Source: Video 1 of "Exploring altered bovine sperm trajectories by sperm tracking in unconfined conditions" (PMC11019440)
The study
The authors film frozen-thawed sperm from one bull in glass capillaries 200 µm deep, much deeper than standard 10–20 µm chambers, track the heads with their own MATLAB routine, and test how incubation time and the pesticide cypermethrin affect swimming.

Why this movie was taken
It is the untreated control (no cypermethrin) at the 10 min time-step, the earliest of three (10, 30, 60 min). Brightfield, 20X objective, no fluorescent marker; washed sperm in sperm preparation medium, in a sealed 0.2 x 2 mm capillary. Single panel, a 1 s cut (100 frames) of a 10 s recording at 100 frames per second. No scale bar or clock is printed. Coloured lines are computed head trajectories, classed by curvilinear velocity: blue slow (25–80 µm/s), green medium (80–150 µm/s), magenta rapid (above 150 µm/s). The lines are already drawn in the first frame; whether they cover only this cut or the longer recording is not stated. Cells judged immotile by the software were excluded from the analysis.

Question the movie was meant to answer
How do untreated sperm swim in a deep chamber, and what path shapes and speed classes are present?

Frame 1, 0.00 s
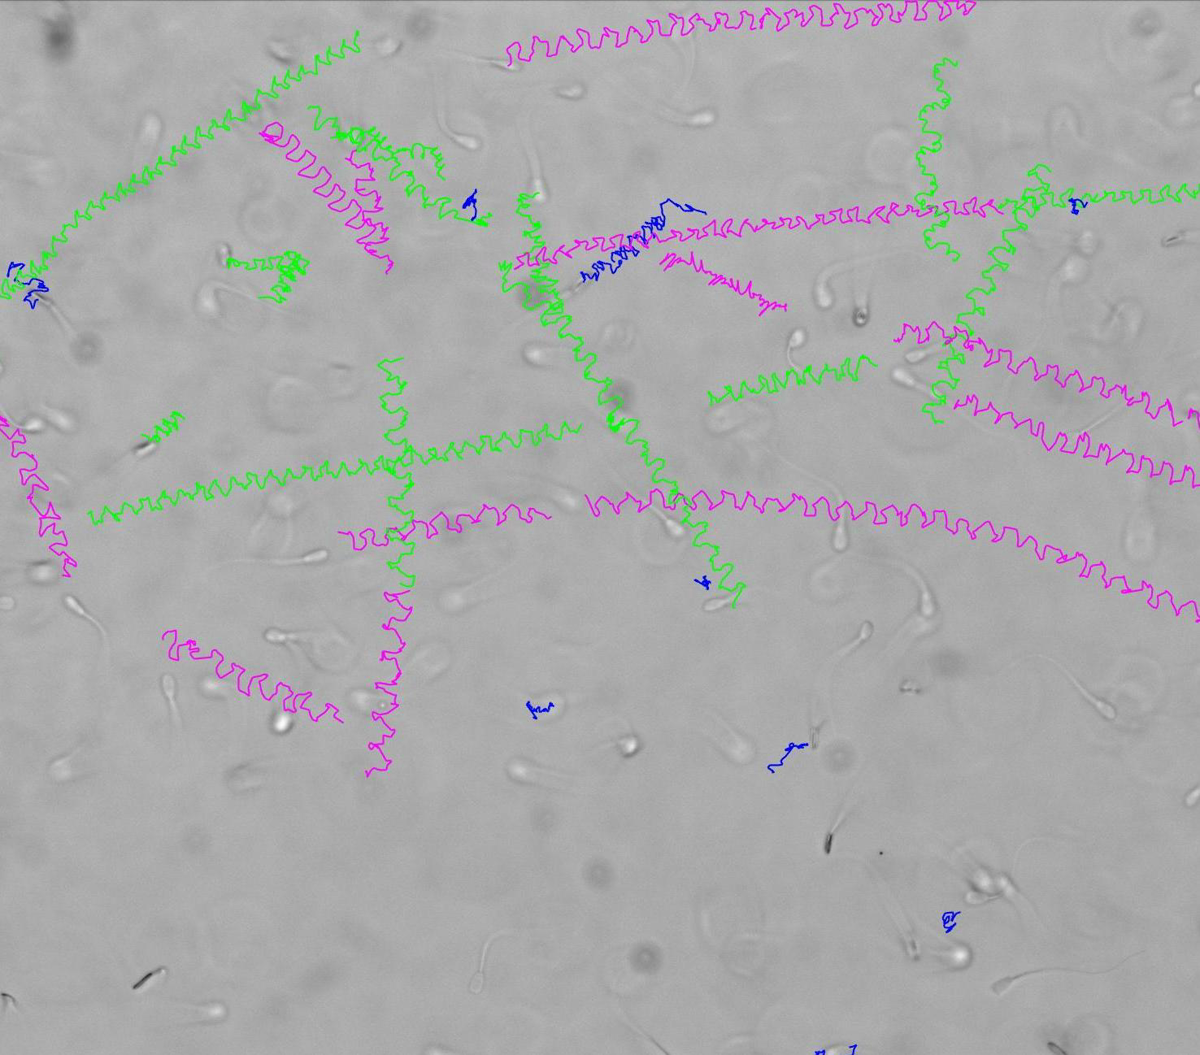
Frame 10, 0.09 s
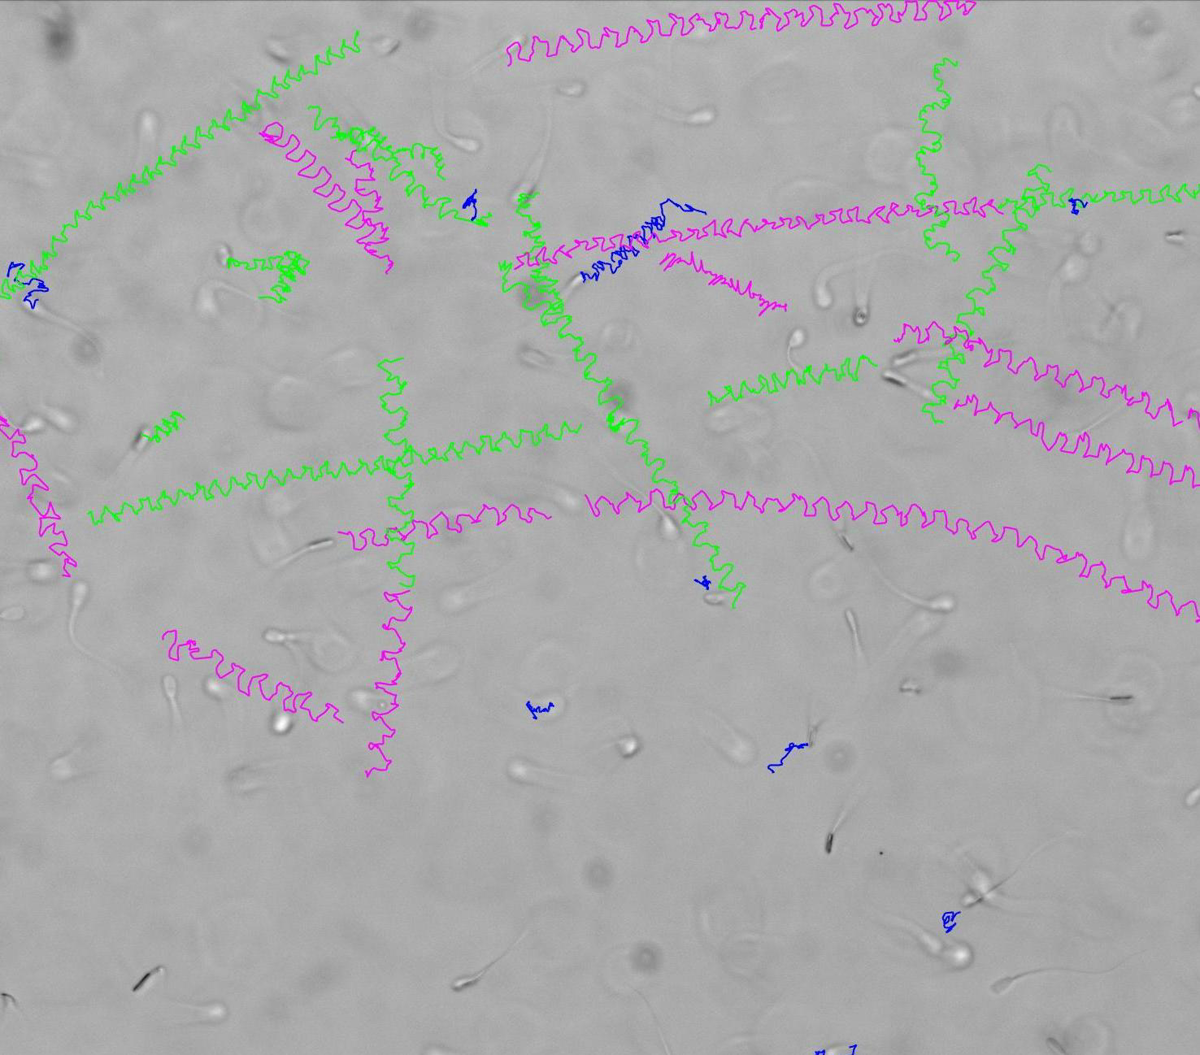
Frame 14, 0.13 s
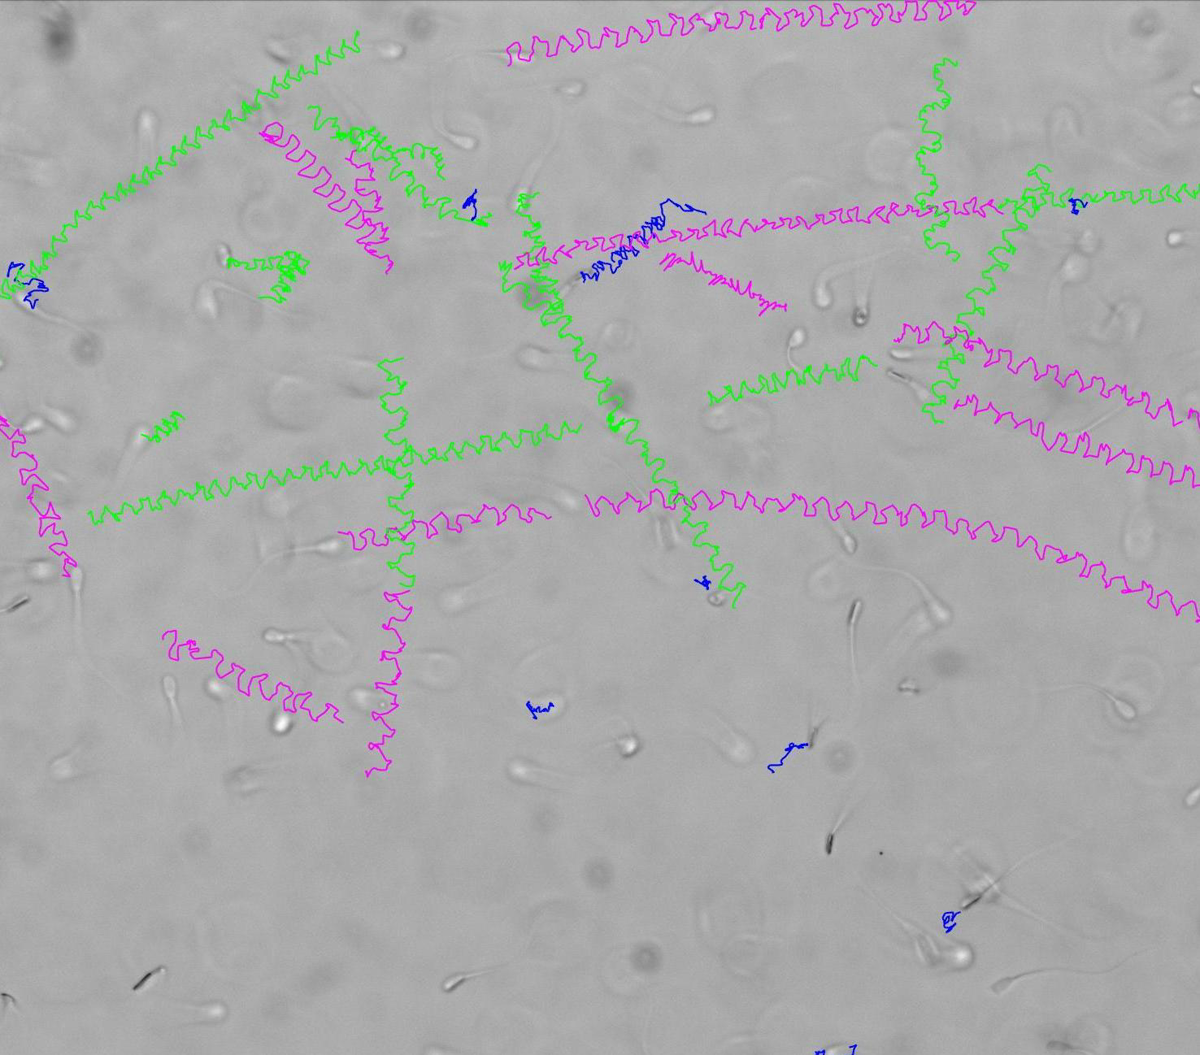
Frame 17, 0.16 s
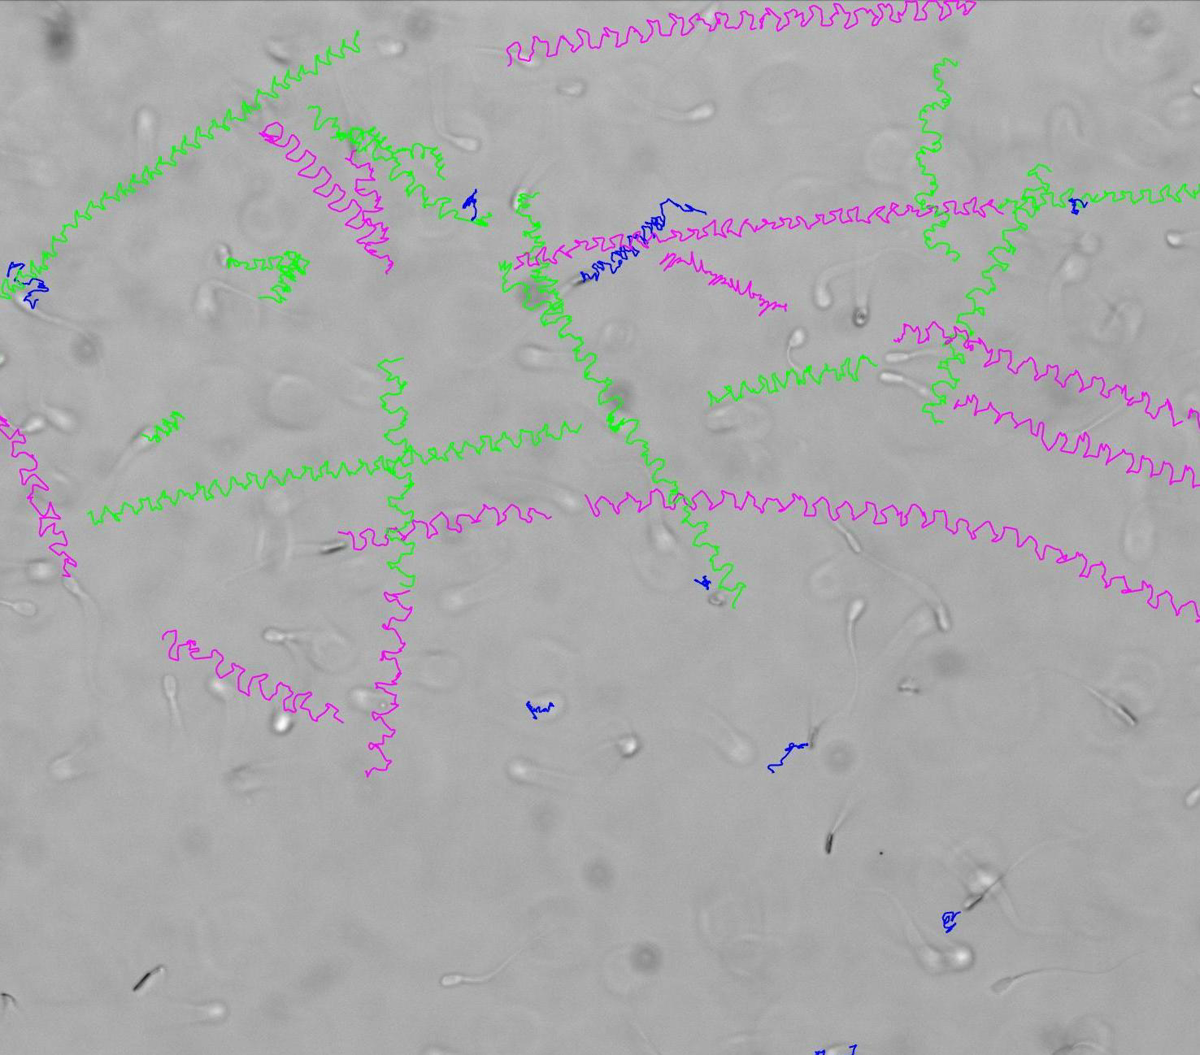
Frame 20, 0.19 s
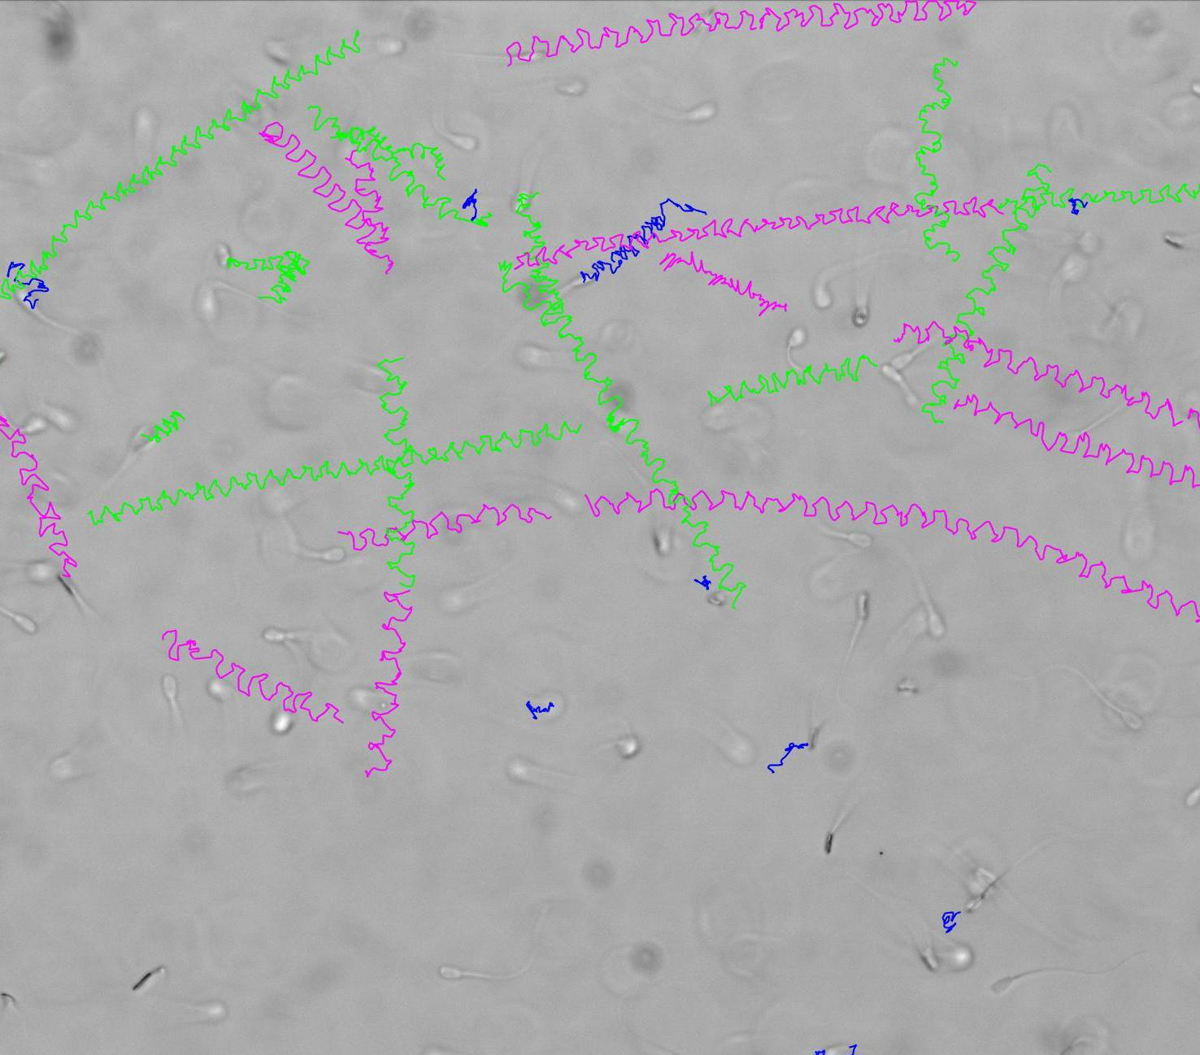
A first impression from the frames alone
Collinear tracks break where stationary bodies lie, so one sperm may be counted as several. Seen: the short and long rapid tracks line up end to end, and a pale head that stays put for the whole cut lies in the gap between them. The short medium track right of centre lines up in the same way with the long medium track to its left, and that gap holds stationary pale heads and a dark blurred body. The mid-left sperm is advancing toward the first gap, and a sperm on the short medium track is moving toward the second. Inference: a passing sperm is probably lost when its head merges with a stationary one and is then restarted as a new track, or it really stalls against the obstacle. Either way, fragments would inflate track counts and give one cell two speed values. Immotile cells left out of the analysis could then still shape the results.

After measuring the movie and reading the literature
Broken sperm tracks: real, but obstacles not proven
Two pairs of drawn sperm paths line up across gaps, but no sperm is seen crossing either gap, and no general link between path ends and stationary cells could be shown.

What could not be tested comes first. The movie ends before either sperm reaches its gap, so nobody is seen crossing (0 of 2), and whether one cell made both pieces is inferred. A general link between path ends and stationary cells was tested and not established.

The reader saw coloured sperm paths that stop and resume along the same line, with stationary cells in the breaks. Both gaps exist. The first is about 17 um wide and a pale head that never moves sits in it; head and gap appear again in the paper's Figure 2A, taken at another moment. The second is about 53 um wide and its obstacle is unconvincing: only one end lies near a body, which is faint, out of focus and flickering. So the obstacle is clear in 1 of 2.

Several things fit one cell per pair. Each sperm heads for its gap, nobody swims along either long piece during the cut, and the journeys fit in ten seconds. Several do not help or go against it: Figure 2A shows two heads on the long rapid path, wavelengths are shared by same-colour tracks, and the medium pair differs by up to 15%. I put one-cell identity at about 0.7 for the first pair and 0.5 for the second.

The cut does show how these tracks begin. Both short tracks (2 of 2) start late, on sperm visible since frame 1. One start follows overlap with a second, moving head. The other is on an isolated head flickering bright and dark. Neither is near a stationary body (0 of 2). Why the tracker started late is inferred from appearance. The paper's settings would leave gap 1 unbridged and would discard pieces under 100 points.

Across 79 path ends in four movies, ends looked enriched near bodies against points along tracks (29% versus 14%), but not against open field (29% versus 40%); the drawn lines bias the two in opposite directions. An earlier, contaminated version pointed against any link.

The authors describe missed detections and gap closing but count tracks as cells and, in the parts read, do not discuss remaining breaks. Figures 3 and 4 were read as captions only. Fragmentation and overcounting after brief loss or crossing are already described for sperm trackers. This is an ordinary analysis limitation, shown in two examples; its effect on class percentages is unmeasured. Incidentally, Supplementary Videos 2 and 5, labelled control and cypermethrin, are identical in 100 of 100 frames.

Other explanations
1. A stationary head causes the break by merging. About 0.35 at gap 1, where a head lies in the gap; about 0.15 at gap 2. Against: the association of ends with bodies depends on the null. Interior-track null: pooled within 15 px 29% vs 14%, p=0.0005; but within 40 px p=0.18, for the strongest bodies p=0.056, and by movie the excess is in the main movie and Video 6, while Video 2 shows a deficit at 40 px for strong bodies (5% vs 26%). Free-field null: 29% vs 40%, p=0.98. Overlay masking biases the two in opposite directions. 
2. Different sperm made the two fragments. Not excluded: about 0.3 for gap 1, 0.5 for gap 2. 
3. Physical stall at the obstacle. Untested; no event seen. 
4. The sperm left focus in the 200 um deep chamber. Plausible for gap 2, untested.

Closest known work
Nearest: PMC12737012 (opened in passages). Brief detection loss, occlusion or close passing gives new IDs, inflated counts and fragmented paths, with overcount measured. Same mechanism and consequence; it differs in tracker and video, and the passages read do not single out stationary bodies. PMC12912684 (opened in passages): dropout makes new sperm seem to appear, crossing swaps paths, linking settings decide whether one cell becomes several short tracks; immotile sperm can mislead tracking benchmarks. PMC5864867 (not opened; abstract opening only): collision and occlusion in sperm tracking. Left as new: only the two examples in this dataset, not a new kind of result.

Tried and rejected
First end-versus-body test rejected: the body map was contaminated by the drawn lines, and it pointed AGAINST the hypothesis (ends farther from bodies, pooled p=0.99 or more). Repeated with wider masking (mixed, partly for) and with a free-field null (against or neutral). Unresolved. Main-movie ends were picked by hand; those of other movies by skeleton. Wiggle wavelength as a fingerprint of one cell rejected because same-colour tracks share it. Amplitudes in a check were inflated by poor detrending and replaced in a check. The single Fig 2A frame cannot settle which head made the long track.

